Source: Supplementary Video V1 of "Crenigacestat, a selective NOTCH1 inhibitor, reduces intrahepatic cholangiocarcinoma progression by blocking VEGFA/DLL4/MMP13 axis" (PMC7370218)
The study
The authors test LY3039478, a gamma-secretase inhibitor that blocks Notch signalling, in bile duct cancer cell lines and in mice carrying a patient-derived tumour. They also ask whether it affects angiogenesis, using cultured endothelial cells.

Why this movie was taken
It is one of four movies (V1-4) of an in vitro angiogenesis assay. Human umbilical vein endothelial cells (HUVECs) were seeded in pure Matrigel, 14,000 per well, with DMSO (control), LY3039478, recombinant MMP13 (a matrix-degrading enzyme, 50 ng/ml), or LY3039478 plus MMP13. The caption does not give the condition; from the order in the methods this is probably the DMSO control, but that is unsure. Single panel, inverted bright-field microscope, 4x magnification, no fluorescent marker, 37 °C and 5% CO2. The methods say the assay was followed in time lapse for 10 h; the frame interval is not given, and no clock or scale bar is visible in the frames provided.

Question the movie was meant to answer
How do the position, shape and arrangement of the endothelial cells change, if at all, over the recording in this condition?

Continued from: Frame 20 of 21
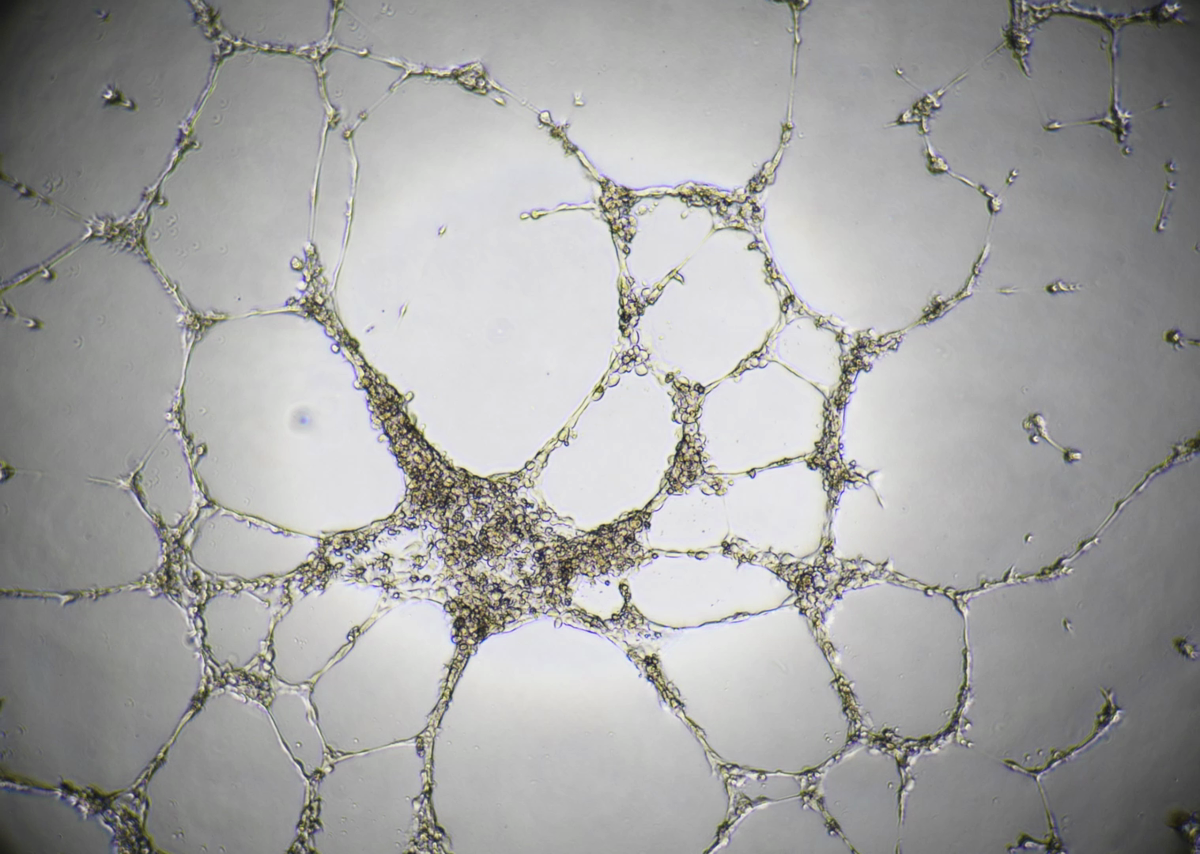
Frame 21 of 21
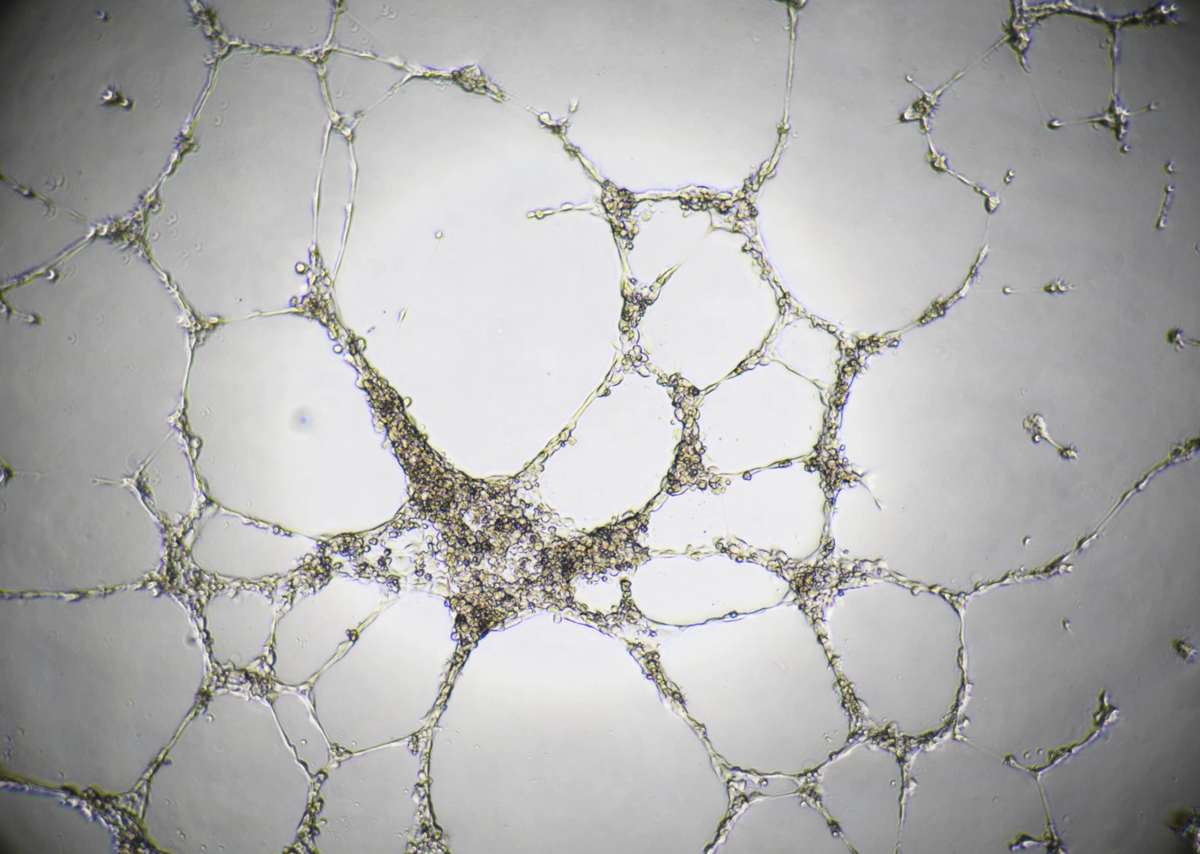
The endothelial cells end the recording as a connected, tension-bearing network that is adjusting details rather than rearranging. The main cords and broad meshes creep slowly but have not quite stopped, and the compact crowd keeps its outline, with most cells still round, so adhesion has outlasted spreading there.

Change is clearest in thin links. Above the crowd, cells on the stalk have drawn into a smoother, shorter taper, and the process ahead of them has faded until its middle can hardly be followed, so this link is still failing. Left of the large upper gap, two neighbouring strands, whose short cross-link had parted, have come together again at their upper ends, probably through cadherin adhesion. The lower-right chain is still tied to the network by a faint thread, although its leading cell has drawn back.

Across the movie, cells gathered quickly, then coarsened the network ever more slowly, keeping thick cords while weak bridges came and went. Specks in the bare gel drifted toward the crowd for most of the recording, more slowly toward the end, so pulled matrix probably contributed to the gathering. This well alone cannot show what Notch inhibition or MMP13 does.

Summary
Endothelial cells on Matrigel build capillary-like networks by gripping the matrix, pulling with actomyosin and joining through VE-cadherin junctions. These mechanisms are known from other work; unlabelled bright-field shows only their outcome. Times assume that the 21 frames span 10 h evenly, which is plausible because the companion movies run through the same stages in about 60 frames.

At frame 1, cells formed short chains, small clumps and a broad central crowd of mostly round cells. By frame 4 (about 1.5 h) chains had linked through multicellular nodes, and by frame 7 (3 h) cords enclosed rounded, nearly cell-free meshes. Reshaping, contraction and movement explain this without division. From frames 7 to 19 (3–9 h) the cells coarsened the network: the crowd compacted into one dense mass, small loops closed, neighbouring strands merged and thin links formed and failed. Cord movement slowed gradually, to about a quarter of its starting pace by frames 19–21 (9–10 h), consistent with junctional tension approaching balance with matrix grip. Isolated clumps shortened, while thick cords persisted.

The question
Position, shape and arrangement all changed. Scattered cells and short chains gathered into a branched network (frames 1–7), leaving large bare spaces. Many cells elongated within cords, whereas most in the central mass stayed round. The network then lost small loops and weak links (frames 7–19) and changed only slowly at the end (frames 19–21), without quite stopping. The movie answers the descriptive question clearly for this field, but only partly for cell shape, because cells overlap in the mass and thin processes are hard to resolve. It does not show lumens, and the condition is only probably DMSO. The three companion movies show the same sequence of linking, coarsening and slowing; with one field each and different starting densities, they cannot rank the effects of Notch inhibition and MMP13.

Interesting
1. The crowded cells compacted into a solid mass while sparser neighbours formed cords (frames 1–19). High density may favour cell–cell adhesion over spreading, although gel thickness or poor viability could contribute. A densely seeded corner in companion movie V4 also condensed into a thick mass, which supports density. Confidence: moderate. Test: seed graded densities on gels of measured thickness, with a viability dye and VE-cadherin imaging.

2. Thin, cell-poor links often lost their cells and dwindled to fine threads, while thick cords lasted. The upper-right bridge, complete at frames 8–9, had parted by frame 10 with a thread still visible at frame 13. Links may need enough cells to bear tension, and the threads may be retraction fibres or drawn gel. Confidence: high for the pattern, low for the cause. Test: label membrane and matrix, cut cords by laser and inhibit myosin.

3. Tiny specks in the bare meshes drifted toward the crowd for most of the movie, at roughly a fifth to a third of the speed of the cords. The cells are probably pulling the gel inward, so part of the gathering need not be migration; specks stuck only to the surface would be a weaker guide. Confidence: moderate. Test: track beads embedded in the gel, with and without myosin inhibition.

4. A loose group in the large upper gap extended a process toward the nearest cord (frame 13) and had attached as a side branch by frame 18. It may sense matrix strain or a secreted cue, but chance is possible. Confidence: low. Test: track many loose cells, with matrix softening or VEGF-receptor inhibition.

